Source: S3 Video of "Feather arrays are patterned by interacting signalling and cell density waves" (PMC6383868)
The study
The authors examine how signals between cells, mesenchymal cell movement and density, and mechanical processes contribute to the feather arrangement in embryonic skin.

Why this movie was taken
To follow single cells in living skin. Dorsal skin from a transgenic Chameleon chicken embryo (E6.5 in the caption; the methods say E6) was cultured on a filter. TAT-Cre, applied under the dermis, triggers random recombination in scattered cells, which switch from nuclear blue to a cytoplasmic fluorescent protein. No other treatment is stated. This confocal plane is focussed on epithelial (epidermal) cells. Top: green channel; middle: red channel; bottom: merge. Green and red mark recombined cells, not different cell types; unlabelled cells are not seen. Arrowheads: midline position. Red line: scale bar, 200 µm. Images were taken every 15 min; about 9 h are shown. The printed clock reads 09:14:59 in the first supplied frame and 08:59:59 in the last, so the file may loop or be out of order: follow the clock.

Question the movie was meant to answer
Do cells in this layer move and, if so, how do their movements compare with those of their neighbours?

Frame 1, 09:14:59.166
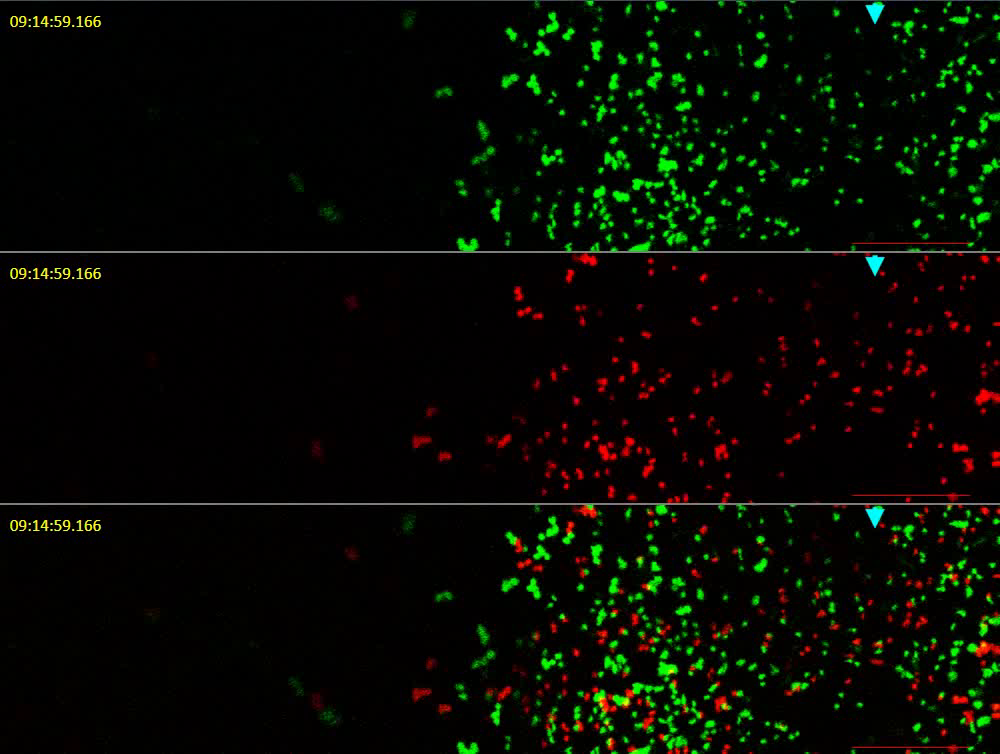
The embryonic chick's dorsal skin is two tissues signalling to each other: an epidermal sheet, with cells joined by junctions on a basement membrane, and a looser dermal mesenchyme beneath. In work on this skin, epidermal signals such as FGF20, primed by EDA/EDAR, gather mesenchymal cells into condensations under feather placodes, and rows of primordia spread laterally from near the midline. Mosaic recombination makes individual epidermal cells traceable, so the test is whether they migrate independently and exchange neighbours, as motile mesenchymal cells can, or are carried together as a sheet.

Here the epidermis holds many compact labelled cells, single or in small clusters, with the two reporters intermingled around the midline and out onto one flank. The clusters may be sister cells or neighbours that recombined separately. Farther laterally, labelled cells are few, and several look larger and dimmer; they may be flatter cells, such as periderm, or lie out of focus, and Cre may have reached fewer cells there. No regular feather array is evident, but unlabelled cells are invisible, so placodes could be missed. The clock reads over nine hours, so this is probably a late state rather than the start, and one frame cannot yet show motion.

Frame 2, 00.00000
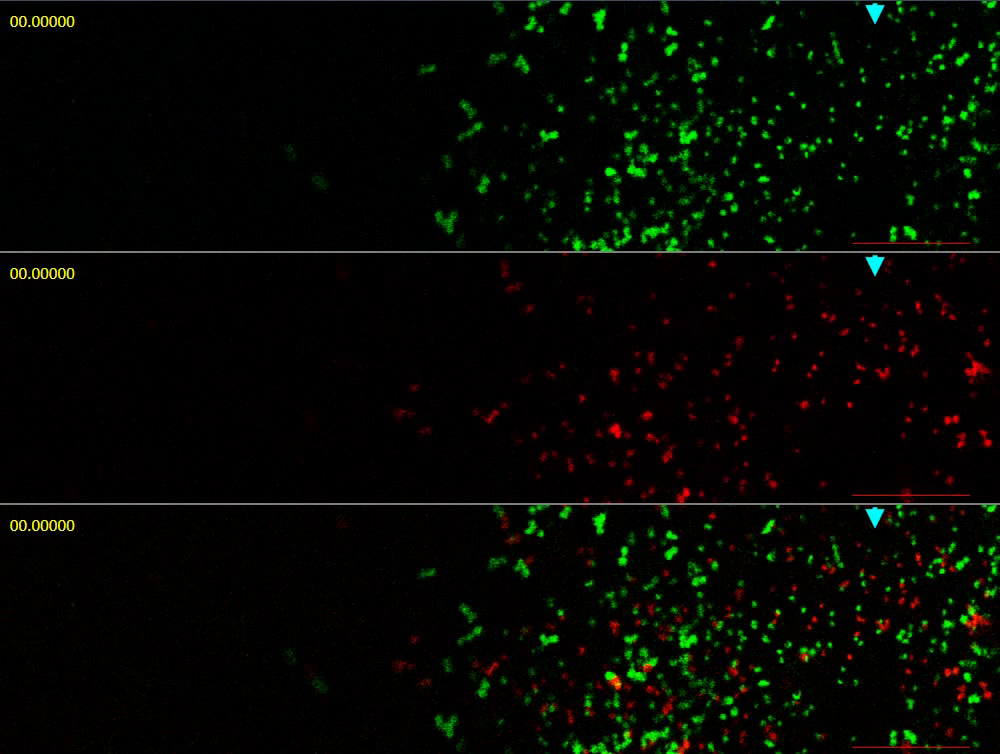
The clock has reset, so this is the start of the culture and the previous note described its end, as suspected. Read forward, the epidermis moves as a connected but deforming sheet. Single cells and small clusters carrying either reporter mostly keep their order, but different parts of the sheet travel different ways. On the outer flank they shift about 20–30 µm toward the midline over 9 h. From the mid-flank inward they shift about 25–30 µm away from it, fading to a few micrometres beside the midline, and clusters just across the midline move 10–15 µm the other way. The flank is therefore shorter at the end and the midline region wider. All share a shift along the midline axis, about 40 µm on the outermost flank and near the midline but only 15–20 µm on the mid-flank.

Cell-cell junctions probably hold neighbours together. Drift of the explant could supply the shared axial part; the opposed sideways motion suggests pull by the underlying dermis or contraction in the sheet itself. Two endpoints cannot exclude brief rearrangements between them. Cells look dimmer and less sharp at the start; later brightening could reflect accumulating reporter or better focus.

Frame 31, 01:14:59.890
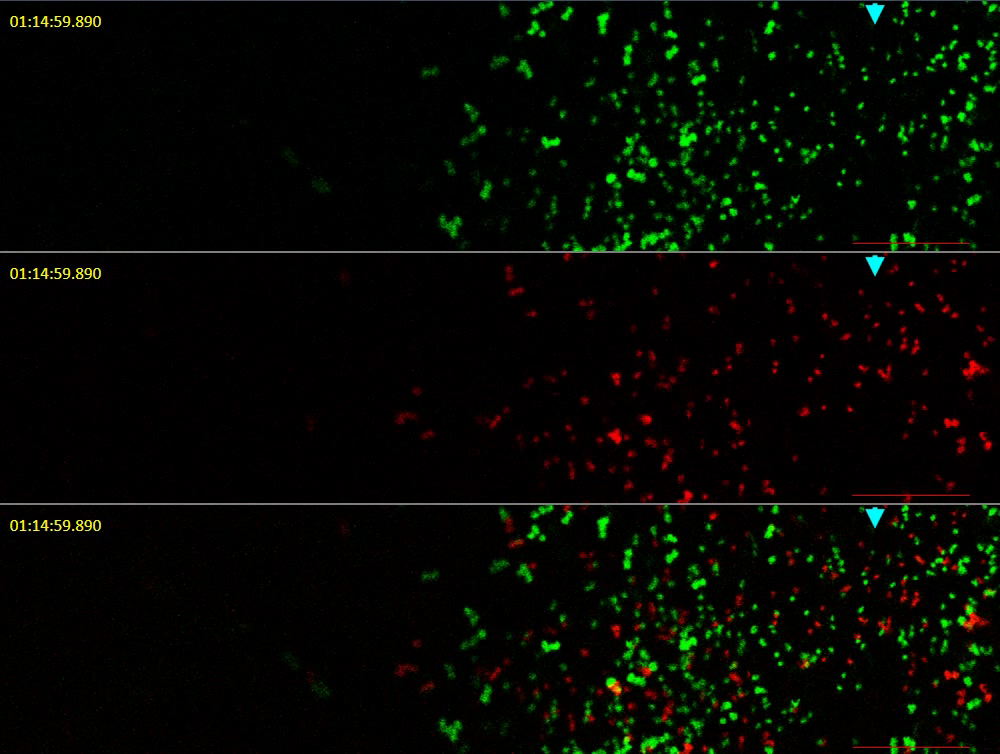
The epidermis is already moving as a sheet, with no sign that its cells migrate independently. Over these 75 min, the labelled cells and clusters on the outer flank move roughly 7 µm along the midline axis and 5 µm toward the midline. They keep their order, spacing and even cluster outlines, so neighbours probably stay joined. The shift builds gradually, at about the pace needed for the 9 h total, which argues against one sudden slip of the explant but not against slow drift.

The movement is not quite uniform. Closer to the midline, the inward component almost disappears, reversing by 1–2 µm in places, and the axial shift ranges from barely detectable to about 10 µm. The flank is therefore already compressing slightly, though so far mainly because its outer side moves in. Contracting dermis could pull it, but this plane cannot show that. Some midline cells sharpen or fade, probably as the tissue crosses the focal plane, so individual matches are less secure there. No cluster clearly scatters, and the labelled cells do not gather into placode-like groups.

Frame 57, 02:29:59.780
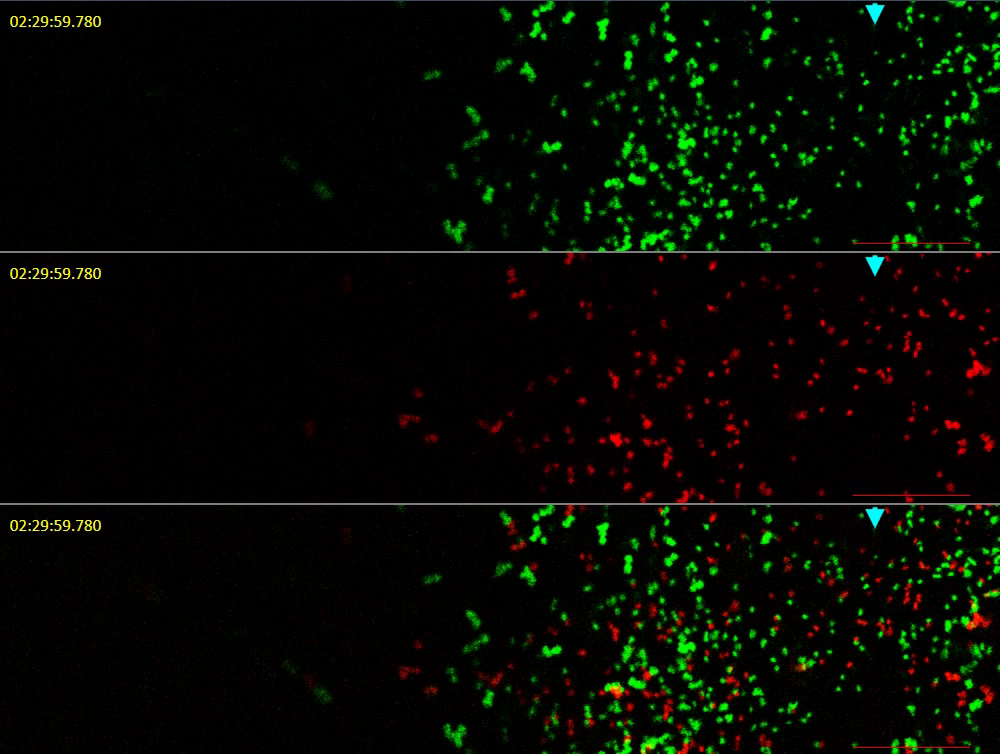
The epidermis still deforms as a connected sheet, and over these 75 min the two sides of the flank begin clearly to converge. Outer-flank cells and clusters keep their order and move about 4–5 µm toward the midline and 5–8 µm along it, the same slow, steady pace as before. Between the mid-flank and midline, however, most matched cells now move roughly 3–7 µm away from the midline, where only hints of such motion showed before. The flank is thus compressing toward a band well lateral to the midline rather than toward the midline itself.

Cells close to the midline barely shift sideways, but those just across it move about 3–5 µm in the opposite direction, toward their own flank. The epidermis over the midline is therefore widening while the flank shortens.

Opposed motion is hard to explain by drift of the whole explant. The epidermis may be dragged by dermal cells contracting or gathering below, or may shorten itself; this plane cannot distinguish these. The shifts are small and some cells blur, so focus or tilt could contribute. No clear independent migration is evident among labelled cells, and no placode-like cluster forms.

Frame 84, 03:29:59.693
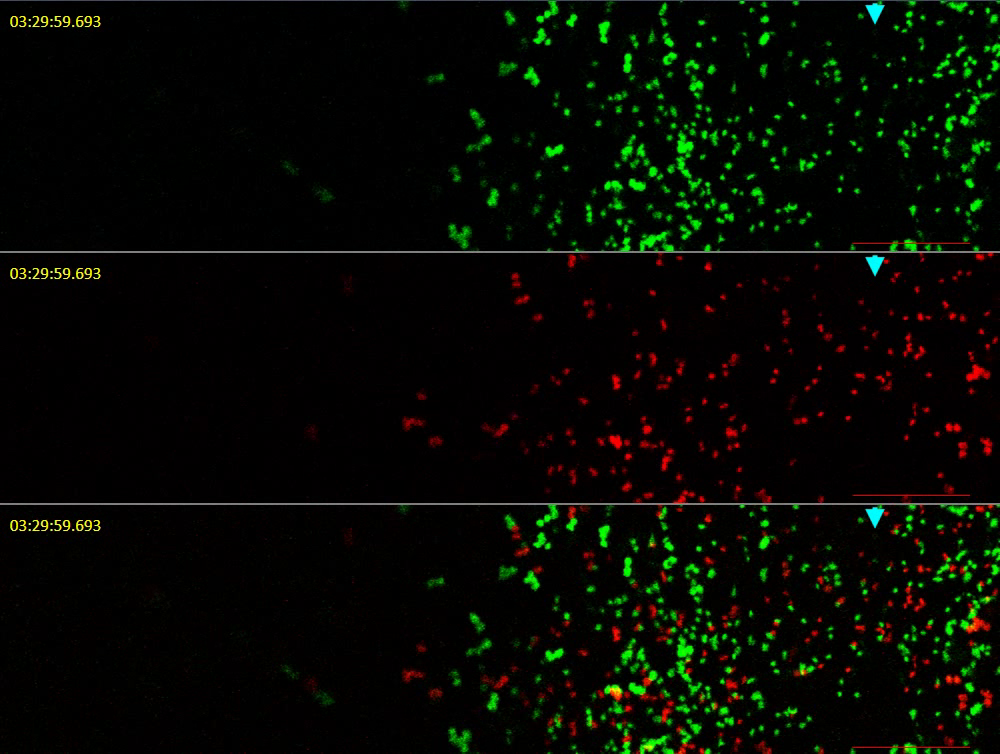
The epidermis keeps converging on the flank as one connected sheet, but this hour its outer side does most of the moving. Outer-flank cells and clusters move about 6–7 µm toward the midline, faster than before, and 4–6 µm along its axis. Mid-flank cells show almost no sideways shift, and those between them and the midline move only about 1–4 µm away from it, more slowly than in the previous interval. Cells beside the midline show the largest axial shift, 8–9 µm, and those across it hardly move sideways, so the widening there has paused. The opposed motion builds over successive time points, making a single focus or tilt jump less likely.

The few dim cells far out on the flank move inward by only about 2 µm on average, although they share the axial shift. If they are epidermal, the sheet is probably stretching lateral to the band toward which it shortens. That would fit local traction, perhaps from dermis contracting or condensing beneath, but epidermal contraction could do the same.

Matched neighbours mostly keep their order, and cluster outlines hardly change. Intact junctions probably let cells shift position without migrating independently. No placode-like gathering is evident among labelled cells.

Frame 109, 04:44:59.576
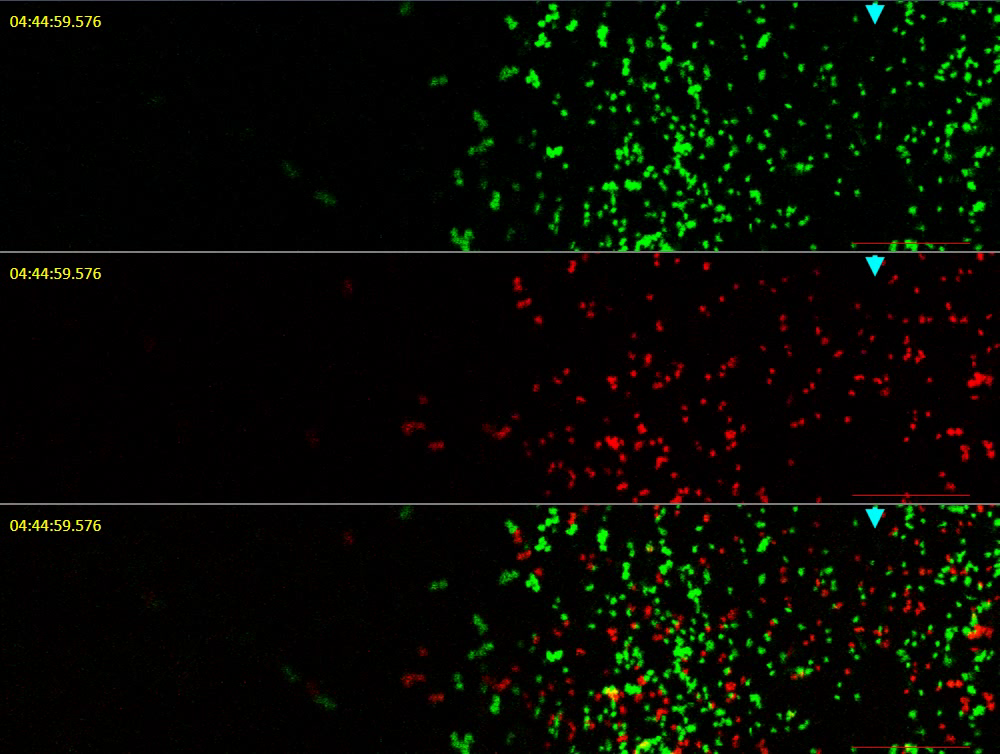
The epidermis continues to converge on the flank as a sheet, with the inner side now moving more than the outer. Over these 75 min, outer-flank cells and clusters move roughly 2–5 µm toward the midline and about 5 µm along its axis, while cells from the mid-flank inward move about 4–7 µm the other way. The turning point has moved slightly outward from the mid-flank, toward the edge of the dense labelling. Mid-flank cells have almost no axial shift, so the sheet also shears along the body axis.

Just across the midline, several recognisable clusters move about 2–5 µm away from it, with axial shifts up to about 12 µm. The midline epidermis may therefore be widening again as the sheet is drawn toward both flanks. Paired traction from contracting dermis could do this, but the visible strip is narrow and dermis is not shown.

The dim cells on the far flank move inward by only about 1–2 µm, less than the outer flank, which fits the stretching there that I suggested. Neighbours mostly keep their order, so deformation of the connected sheet still explains the motion better than individual migration.

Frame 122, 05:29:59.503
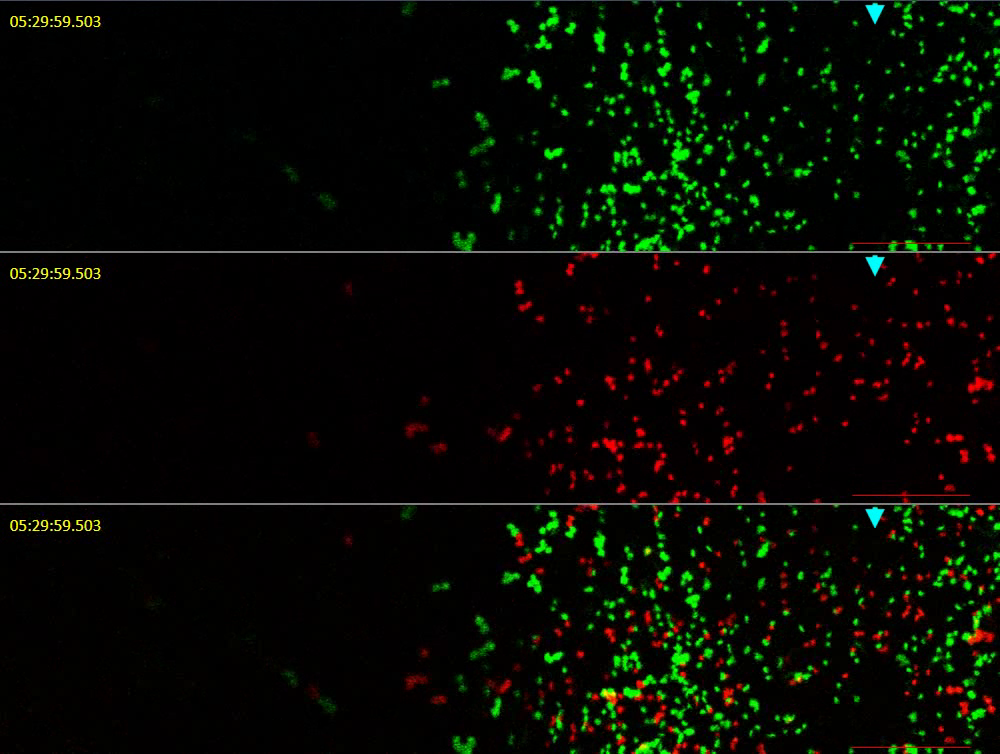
The epidermis continues its slow convergence on the flank as a connected sheet, with no new behaviour in these 45 min. Outer-flank cells and clusters move roughly 2–5 µm toward the midline and 2–3 µm along it, while the dim cells farther out move inward only 1–2 µm, about half as far. Cells from the mid-flank inward mostly move 2–4 µm the opposite way, with axial shifts of up to about 10 µm. The convergence thus persists beyond five hours, so sustained tension, in dermis or epidermis, is likelier than a brief relaxation after mounting.

Just across the midline, recognisable clusters share the axial shift but show no consistent sideways movement, so widening of the midline epidermis, suggested in the last note, is not supported here.

Neighbours in both reporter populations mostly keep their order even where the sheet shortens. Unlabelled cells could still exchange places unseen, but among labelled cells there is no clear independent migration or placode-like gathering.

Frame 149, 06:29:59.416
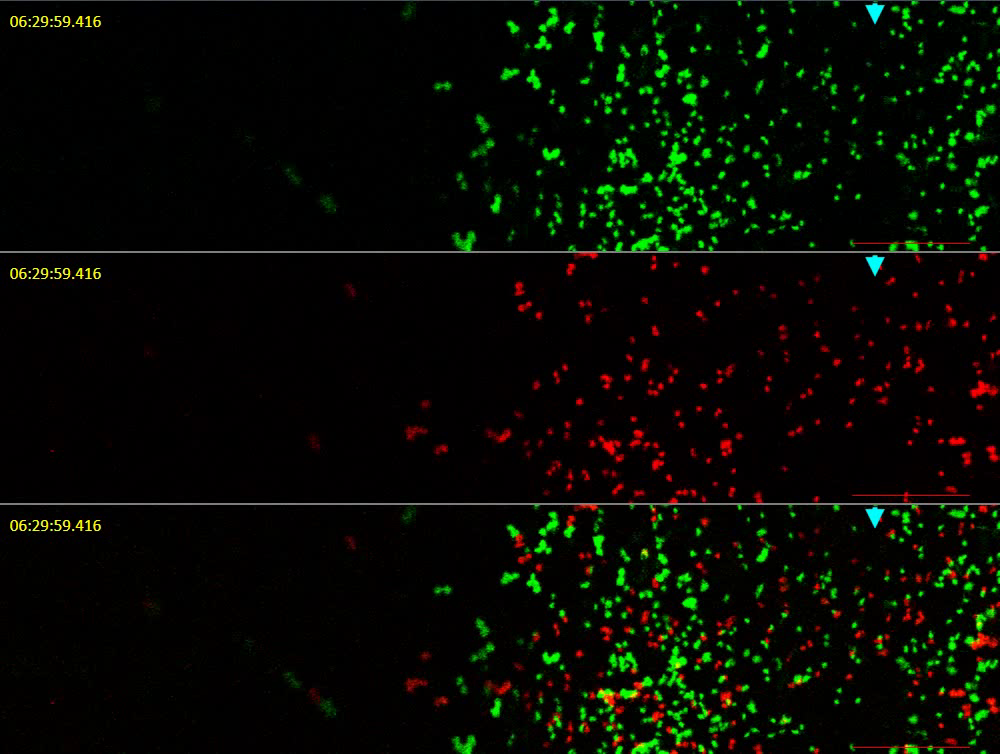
The epidermis still deforms slowly as a connected sheet, but over this hour the inward motion is fading at the outer edge of the densely labelled region. Clusters there barely move sideways, and a few shift 2–5 µm away from the midline, while sparse, dim cells farther out still move inward by up to about 5 µm. Matched mid-flank cells move roughly 3–6 µm outward. The turning point may therefore be shifting laterally from the mid-flank, although these displacements are close to the measurement limit.

Just across the midline, several recognisable clusters move about 3–5 µm away from it and 3–7 µm along its axis. The midline widening I doubted last time regains some support, but looks intermittent. Shifting tension in the dermis or epidermis could explain both changes; explant drift could contribute.

Labelled neighbours keep their order and cluster outlines, so passive transport within the sheet remains likelier than independent migration.

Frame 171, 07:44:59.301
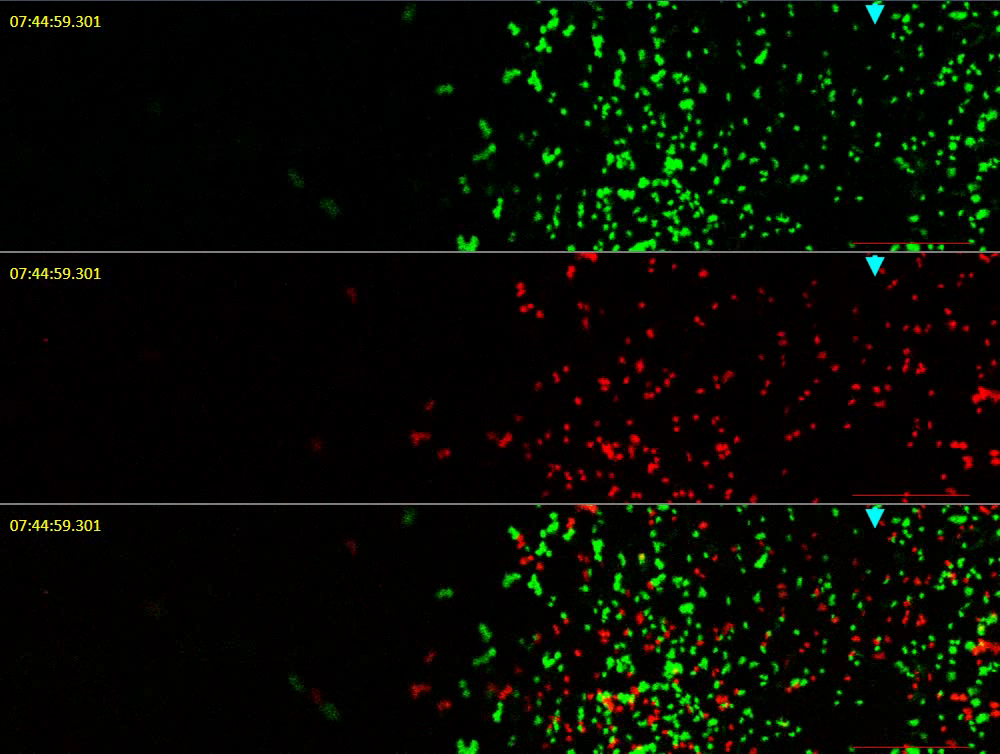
The epidermis is still shortening across the flank as a connected sheet, and the slowdown I reported at its outer edge has not lasted. Clusters just beyond the densely labelled region again move about 3–7 µm toward the midline, and the sparse, dim cells farther out move inward by 1–5 µm, while cells from the mid-flank inward mostly move 4–6 µm the other way, less beside the midline. Cells at the edge of the dense labelling barely shift sideways, which supports a turning point now lateral to the mid-flank.

All share an axial shift of roughly 3–8 µm, which could include explant drift. Opposed sideways motion is better explained by sustained local tension, probably from dermis contracting below or the epidermis itself. Beyond the midline, a few clusters again move slightly away from it, so midline widening remains possible but weakly supported.

Labelled neighbours mostly keep their order and cluster outlines, with no clear independent migration or placode-like gathering, so junctions are probably holding these cells in place relative to one another.

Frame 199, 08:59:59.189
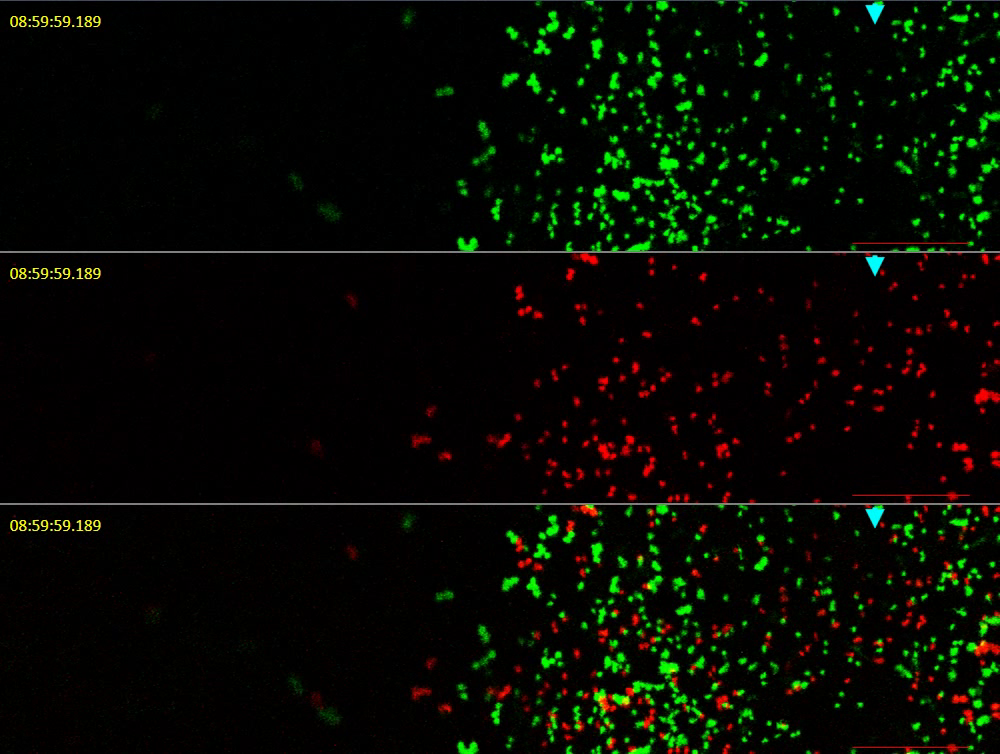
The epidermis is still one connected sheet, but the way it deforms has changed over these 75 min. Its outer flank has almost stopped moving inward: clusters beyond the dense labelling, including the dim cells farther out, move at most about 2–3 µm toward the midline, and cells at the edge of the dense region move 1–2 µm outward. Mid-flank cells, however, move 5–8 µm outward, as fast as at any time. The flank therefore still shortens between its edge and the mid-flank, somewhat more slowly than before.

Cells near the midline no longer follow: they shift about 1 µm the other way, and those across the midline 2–3 µm. The sheet is now stretching chiefly between the mid-flank and the midline rather than over the midline itself. The axial shift has almost stopped on the mid-flank but continues at 3–5 µm on the outer flank and beside the midline. The balance of tension, in dermis or epidermis, may be changing; slow drift of the explant toward one flank would alter which side appears still, but not this stretch.

Most labelled neighbours keep their order to the end. Over 9 h, then, epidermal cells here move mainly because the sheet moves and deforms, probably held together by junctions, not by migrating independently. Whether the dermis drives this cannot be read from this plane.

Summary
The embryonic epidermis, a sheet of joined cells over looser dermis, behaves here as a deformable connected tissue. Read by the clock, labelled cells on the outer flank drift toward the midline and along its axis, about 25 µm and 35 µm between 01:15 and 09:00. Over the same time, cells between the mid-flank and midline move the opposite way, reaching roughly 20–30 µm; this starts in earnest between 01:15 and 02:30. From outer flank to mid-flank the sheet shortens by about 10–15%, mostly in a band roughly 400–650 µm from the midline. The turning point lies in this band and wanders outward toward the edge of the dense labelling. By 09:00 the outer flank has almost stopped, while the mid-flank still moves outward.

Medial to the band the sheet stretches instead. Recognisable cells on the two sides of the midline separate by about 30–40 µm, so the epidermis there widens, in bouts. The far-flank cells move inward only 10–15 µm over the whole movie, so the sheet probably also stretches laterally. Most labelled neighbours keep their order, presumably held by junctions. No feather-like gathering appears among them. Contracting dermis could drive the deformation, but so could the epidermis itself, and explant drift may add to the axial shift.

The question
Epidermal cells do move, but mainly with their neighbours. Labelled cells travel about 35 µm between 01:15 and 09:00, yet pairs that begin within 30 µm of each other typically change their distance by only 1–2 µm. Velocities change gradually with position, as expected of a deforming sheet. Only about 2% of these pairs separate by more than 20 µm, so small local rearrangements occur, but no labelled cell clearly migrates through the sheet. Between 08:59:59 and 09:14:59 the arrangement barely changes.

This movie alone cannot compare epidermis with dermis. In the companion movie focussed on mesenchymal cells, the same tracking shows cells departing from their neighbours' motion about twice as much over an hour (roughly 6 µm against 2.6 µm), which fits individual movement there and not here. Dense areas are harder to match, unlabelled neighbours are invisible, and small exchanges could be missed.

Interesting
1. The epidermis converges on the flank while spreading across the midline. Contracting dermis beneath the flank could pull both sides inward. I am fairly sure of the motion, not the cause. Simultaneous dermal tracking, laser cuts and myosin inhibition, with epidermis alone as a comparison, would test this.

2. The epidermis shears along the body axis. From 01:15 to 09:00, cells beside the midline and on the outer flank shift about 35–40 µm, far-flank cells about 45 µm, but mid-flank cells only about 15 µm. The cells that lag lie in or beside the band where the sheet shortens, so local traction or firmer attachment could hold them back; uneven growth is another possibility. I am fairly sure of the pattern in this one explant. Fiducial marks on the filter and strain maps from several explants would help.

3. A few neighbours do part. Two cells in a mid-flank clump carrying the red-channel reporter move from about 15 to 35 µm apart, and nearer the midline a single cell and a cluster that overlap at 01:15 end about 30 µm apart along the axis. This qualifies my statements about stable order. Junctional rearrangement under strain, division between them, or sliding between periderm and basal layer could do it. I am fairly confident of the separations, not the cause. Membrane and nuclear labels in faster three-dimensional imaging would distinguish them.

